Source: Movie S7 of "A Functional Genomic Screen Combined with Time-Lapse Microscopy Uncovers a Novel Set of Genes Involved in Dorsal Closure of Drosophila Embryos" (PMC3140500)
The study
In dorsal closure, two epithelial sheets move towards the dorsal midline of the embryo, meet and fuse. The authors use RNA interference, mutants and live imaging to study the genes that control this, including pebble (pbl), which encodes a guanine nucleotide exchange factor, a regulator of Rho-family GTPases.

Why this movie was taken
To look at actin-rich structures in the dorsal-most epithelial cells, at the leading edge of the sheet, in living embryos. Left panel: control embryo (labelled wild type; en-Gal4, UAS-mCherry:Moe). Right panel: embryo homozygous for pbl3, a strong hypomorphic allele, with the same marker. mCherry:Moe, the mCherry-tagged actin-binding domain of Moesin, highlights actin and is shown in greyscale. It is made only in engrailed-expressing stripes of epithelial cells, so neighbouring cells are not visible. Confocal microscope; the printed clock runs from 0.0 to 14.5 min over 30 frames (about 0.5 min apart). Scale bars 5 µm.

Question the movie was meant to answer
What do actin and protrusions at the leading edge of these cells look like over time, and does the pbl mutant differ from the control?

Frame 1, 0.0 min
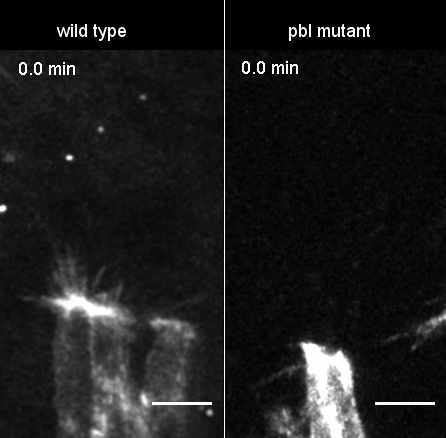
The cells in view are dorsal-most epidermal cells, the front row of a sheet advancing over the amnioserosa, which is unlabelled and occupies the dark space dorsal to them. In closing embryos, these cells elongate dorsoventrally and assemble a contractile actomyosin cable along their leading edge. They also extend filopodia and lamellipodia, which help opposing sheets find matching segments and zip together. Rho-family GTPases govern both structures. Pebble, the fly Ect2, is best known for activating Rho1 in cytokinesis; the test here is whether it also shapes leading-edge actin.

In the control, the elongated engrailed cells concentrate mCherry:Moe along their dorsal margin, consistent with a cable, and a tuft of fine filopodia reaches up to about 4 µm over the amnioserosa. The edge is uneven: one cell carries most of the tuft, and the cell set slightly apart has a weaker rim.

In the mutant, the labelled group ends in a concave front with two pointed corners and no clear dorsal filopodia. Actin protrusions are not abolished, however: a thin process leaves its flank, and others extend from labelled material at the edge of the field. The concavity may reflect uneven tension or attachment. The near-saturated signal could hide a cable, and one time point cannot show protrusion dynamics.

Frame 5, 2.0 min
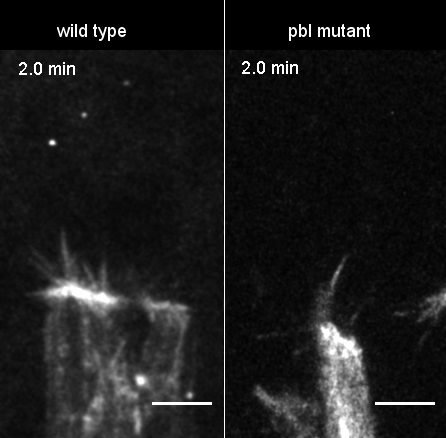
The pbl mutant cells can assemble dorsal protrusions quickly, so the bare front at 0.0 min was a transient state, not a fixed defect. Between 1.0 and 1.5 min a faint process appears at one corner, already about 5 µm long. By 2.0 min it reaches about 6 µm, with a thin, bright tip on a broad, diffuse base, probably bundled filaments growing out of a looser, lamella-like network. Rapid polymerization could explain this, though a process tilting into focus would look as abrupt. Finer flank processes come and go. As the signal falls below saturation, mCherry:Moe proves concentrated at the front, which is now less notched.

The control keeps its bright actin band while remodelling filopodia above it: one spike of 4–5 µm, distinct by 1.0 min, persists while others change. The separate cell's rim becomes straighter, perhaps through tension. The sheet's apparent advance is mostly drift, since specks over the amnioserosa shift similarly.

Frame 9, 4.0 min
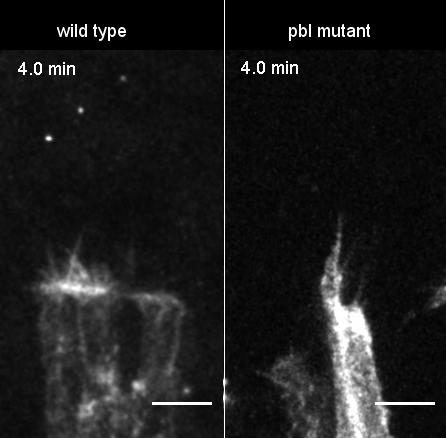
The mutant cell remodels its dorsal process from a single spike into a thick, branched projection, so losing Pebble activity has not stalled protrusive actin assembly here. At 2.5 min the process is one bright spike; by 3.0 min it forks into two over a mesh of actin, and then one branch lengthens as the other fades. By 4.0 min an actin-rich base, brighter along its margins, tapers into a tip about 7 µm beyond the front. This supports the earlier idea of bundles growing from a lamella-like network, though refocusing may add to the brightening. The front is notched again, probably because one corner is being drawn out. A thin filament of about 6 µm from the neighbouring labelled cell points toward this one at 2.5 min, bends, and is gone by 3.5 min.

In the control, two neighbouring filopodia lean together at their tips, then shorten into a mesh, while the actin band persists and flattens. Relative to the amnioserosa specks, the sheet makes no clear advance.

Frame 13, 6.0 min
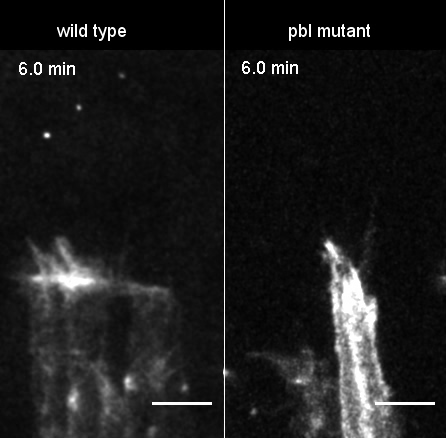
The mutant cell is now filling in behind its spike. A faint web of actin fans out beside the spike at 4.5 min, the notch closes by 5.0–5.5 min, and the bright, dense actin moves about 3 µm dorsally into the projection, roughly twice as far as the neighbouring labelled cells shift, so only part of this is drift or movement of the whole sheet. The spike meanwhile thickens and its tip withdraws by about 2 µm, and the front becomes a taper. Lamella-like actin growth probably overtakes the bundle as it retracts or folds back in; some of this could be refocusing. The front is again near saturation, which could hide a cable. A very faint filopodium of 5–6 µm extends from the other side of the front. The labelled neighbour narrows a ragged lamella into a 4 µm process pointing away from this cell.

The control holds its straight actin band, which still separates cell bodies from protrusions. Above it, filopodia consolidate into two thicker, slanted bundles of 3–4 µm. The rim of the separate cell now runs almost in line with the band, consistent with shared tension. Net advance past the amnioserosa specks is at most about 0.5 µm.

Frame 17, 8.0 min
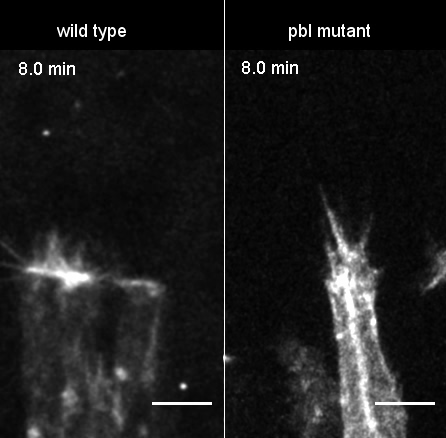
The pbl mutant epidermis replaces its blunt, retracting projection with slender filopodia, so protrusive actin is turning over rather than locked in one shape. The old spike collapses into a corner by 6.5 min. By 7.0 min two filopodia stand beside the persistent faint one; by 7.5 min a single straight spike of about 7 µm replaces the pair, probably because they zipped together, though one may have retracted. It has shortened slightly by 8.0 min. The dense actin behind it loosens into a patchy mesh, with no straight, continuous band like the control's. The labelled line running back from the spike could be a junction, so this "cell" may be two. The neighbour's process disappears, by retraction or loss of focus.

The control keeps its bright band while its slanted bundles gather into one tent-like tuft about 4 µm tall at 7.0–7.5 min, then open into a fan of similar height by 8.0 min, so filopodia bundle and separate without losing length. Two thin filopodia now reach sideways over unlabelled neighbours. The separate cell's rim sharpens, consistent with more cable actin, yet the sheet barely advances.

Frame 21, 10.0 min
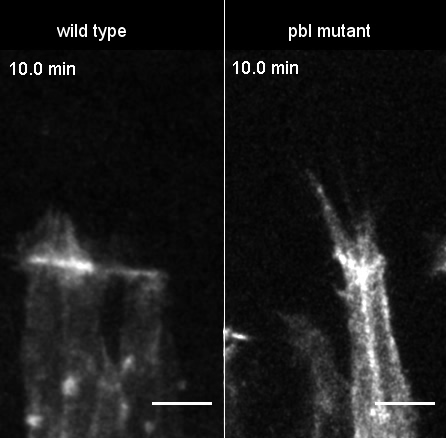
The pbl mutant epidermis keeps rearranging actin bundles around one long-lived spike. At 8.5–9.0 min the front carries several filopodia, with parallel bundles brightening at the spike's root. By 10.0 min a single spike of about 8 µm dominates beside a diffuse, lamella-like web, so neighbouring filopodia probably merged into it or were resorbed. The patchy actin meanwhile gathers into a dense focus where the central line meets the front. That position strengthens the two-cell reading and suggests local contraction or attachment at a junction, though overlapping membranes could also look bright. It still forms no edge-wide band. A labelled cell at the edge of the field extends a stout 2 µm protrusion, and the neighbouring lamella sharpens to a point.

The control's filopodia reassemble into a broad tuft of 4–5 µm while the sideways pair largely disappears. The band and the separate cell's rim now form almost one line, and the sheet gains about 1 µm on an amnioserosa speck, with band and rim advancing together; this is its fastest step so far, although the speck fades sharply, so a focus shift makes the figure tentative.

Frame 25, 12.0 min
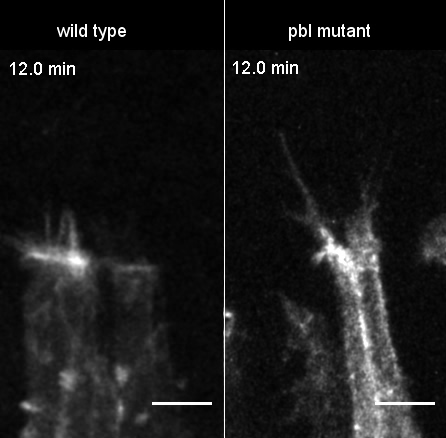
The pbl mutant epidermis channels more actin into its long-lived spike, which lengthens from about 8 µm to about 10 µm by 11.5 min and is still over 9 µm at 12.0 min, roughly twice the length of the control's filopodia. As the spike grows, its distal shaft thins and fades while the dense focus shifts from the central line into its root, probably because new filaments are bundled there or junctional actin is drawn into it. A fan of faint filopodia appears opposite at 10.5 min, then gives way to a lamella-like base with forked tips, leaving a V-shaped front and still no edge-wide band. Pebble loss may favour protrusion over cable contraction, but pbl is also required for cytokinesis in the embryo (PMC10238489), so abnormally large cells could contribute.

The control's tuft resolves into a few straight filopodia of about 4 µm, while others again reach sideways over the unlabelled neighbour. Its band persists, but the separate cell's rim dims and the link to it dims more, making earlier continuity less certain. Net advance is 0.3–0.4 µm.

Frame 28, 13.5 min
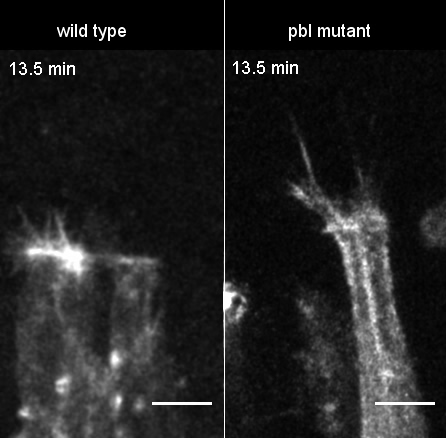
The pbl mutant epidermis redistributes actin from a single dense focus into a second protrusion and the front behind it. The focus at the spike's root breaks up by 13.0 min, while a faint side filament thickens into a stout, fork-tipped arm of about 5 µm, probably a bundle or narrow lamella fed by the same actin. The long spike persists at 9–10 µm. The opposite fan dwindles to one faint filopodium over a rounded, lamella-like base, filling the V. A transverse actin bar of about 3 µm appears at 13.5 min, perhaps a short cable segment, but it does not span the front. The front shifts about 2 µm dorsally and the neighbouring labelled cells about 1.5 µm; with no amnioserosa landmark in this embryo, advance of the sheet cannot be told from drift.

The control's filopodia splay into a short fan of 3–4 µm. The separate cell's rim moves about 0.6 µm dorsally against the remaining amnioserosa speck and the band about 0.4 µm, straightening the edge, as shared tension would. The whole control panel brightens in one step at 13.5 min, background included, so its brighter band and clearer link do not report new actin; relative to the rim, the link is unchanged since 12.0 min.

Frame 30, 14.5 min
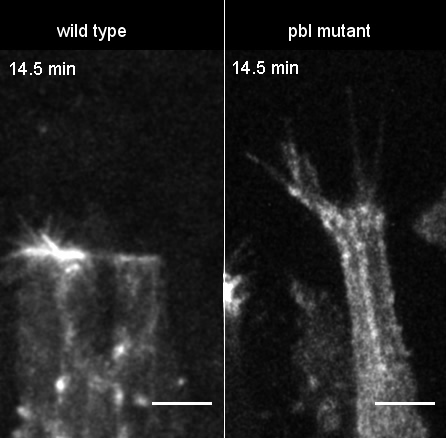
The pbl mutant epidermis ends the movie still building protrusions rather than settling its front into a cable. The long spike broadens into a mesh at its root by 14.0 min, then becomes two loose, lamella-like strands. The side arm meanwhile straightens into a bundle reaching about 9 µm from the front, so the two now branch from a shared stalk, probably fed by one actin pool. On the opposite side, two very faint filopodia appear by 14.0 min and stand over the front at roughly 8 and 10 µm, so the longest processes now arise from both sides of it. The transverse actin bar breaks into patches, which weakens its reading as a stable cable segment. A neighbouring labelled cell also sprouts fine filopodia.

The control's filopodia shorten to about 3 µm and lean along the band, which stays bright and straight, with no clear advance. Across this one pair of embryos, losing Pebble activity spares protrusion but coincides with longer, more irregular processes and no continuous cable; reduced Rho1-driven contractility is one possible cause, abnormal cell size another.

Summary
Dorsal-most epidermal cells pair a contractile actin cable with filopodia and lamellipodia that explore the amnioserosa; Rho-family GTPases regulate both. In the control, a bright, cable-like actin band persists from 0.0 to 14.5 min while filopodia above it, mostly 3–5 µm long, turn over within minutes, in line with lifetimes of about 6 min measured elsewhere (PMC7665897). The separate labelled cell's rim starts about 1.5 µm behind the band and ends almost level with it. The edge closes about 1.8 µm on one amnioserosa speck, all of it after 4 min and about 1 µm of it between 8 and 10 min, when the speck fades sharply, so a focus change weakens this estimate.

The pbl mutant epidermis begins with a notched, bare dorsal front. It extends a process by 2.0 min, branches it by 4.0 min, folds or retracts it by about 6.5 min, and builds slender spikes by 8.0 min. One spike reaches about 10 µm at 11.5 min; by 14.5 min two branches share a stalk beside faint filopodia of 8–10 µm. Actin gathers in shifting foci, without a lasting edge-wide band. The front and neighbouring labelled cells shift dorsally together; with no amnioserosa landmark, sheet advance and drift cannot be separated.

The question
The movie answers this partly. Control cells keep a straight, actin-rich edge beneath short, changing filopodia (4.0, 8.0 and 14.5 min). Mutant cells still make dynamic protrusions, but these are longer, more branched and less evenly arranged (4.0, 12.0 and 14.5 min), and no continuous cable is evident. Saturation could hide one at 0.0 min and again at 3.5–6.0 min, but hardly after 6.5 min. The control's abrupt brightening at 13.5 min includes its background and is not an actin change.

So the two embryos differ clearly. With one small stripe per genotype, unlabelled neighbours, and possible differences in stage, expression and focus, the movie cannot establish how general the difference is. Nor can it separate reduced Rho1 activity from the consequences of failed cytokinesis. The defect need not stop closure: in the study's whole-edge movie (S4), a pbl3 embryo with a patchy leading-edge marker still draws its opening shut.

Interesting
1. The control's faint link between band and separate rim (4.0 and 14.5 min) crosses a cell that should not make the marker. It may be filopodia lying along the edge, or weak expression, rather than the neighbour's own cable. My confidence is moderate that it is not simply the neighbour's cable. Labelling all cells with a second actin marker, plus laser cuts to test tension, would separate these.

2. The mutant stripe narrows toward its front, to about 3.5 µm at 14.5 min, so the front itself shows no obvious enlargement. The study's junction-marker movie (S6) nevertheless shows broader pbl cells than control cells behind the edge, converging in fans on points along it. The narrow front may therefore be the pinched end of large cells rather than evidence of normal size. Confidence is moderate; membrane and nuclear markers in this stripe would reveal cell outlines and failed divisions.

3. In the mutant, actin collects where the probable junction meets the front (10.0 min), then at the spike's root (12.0 min), before a side arm grows. One actin pool may feed several protrusions. Confidence is moderate for the sequence, low for transfer. Photoactivatable actin with myosin and E-cadherin markers could test this.

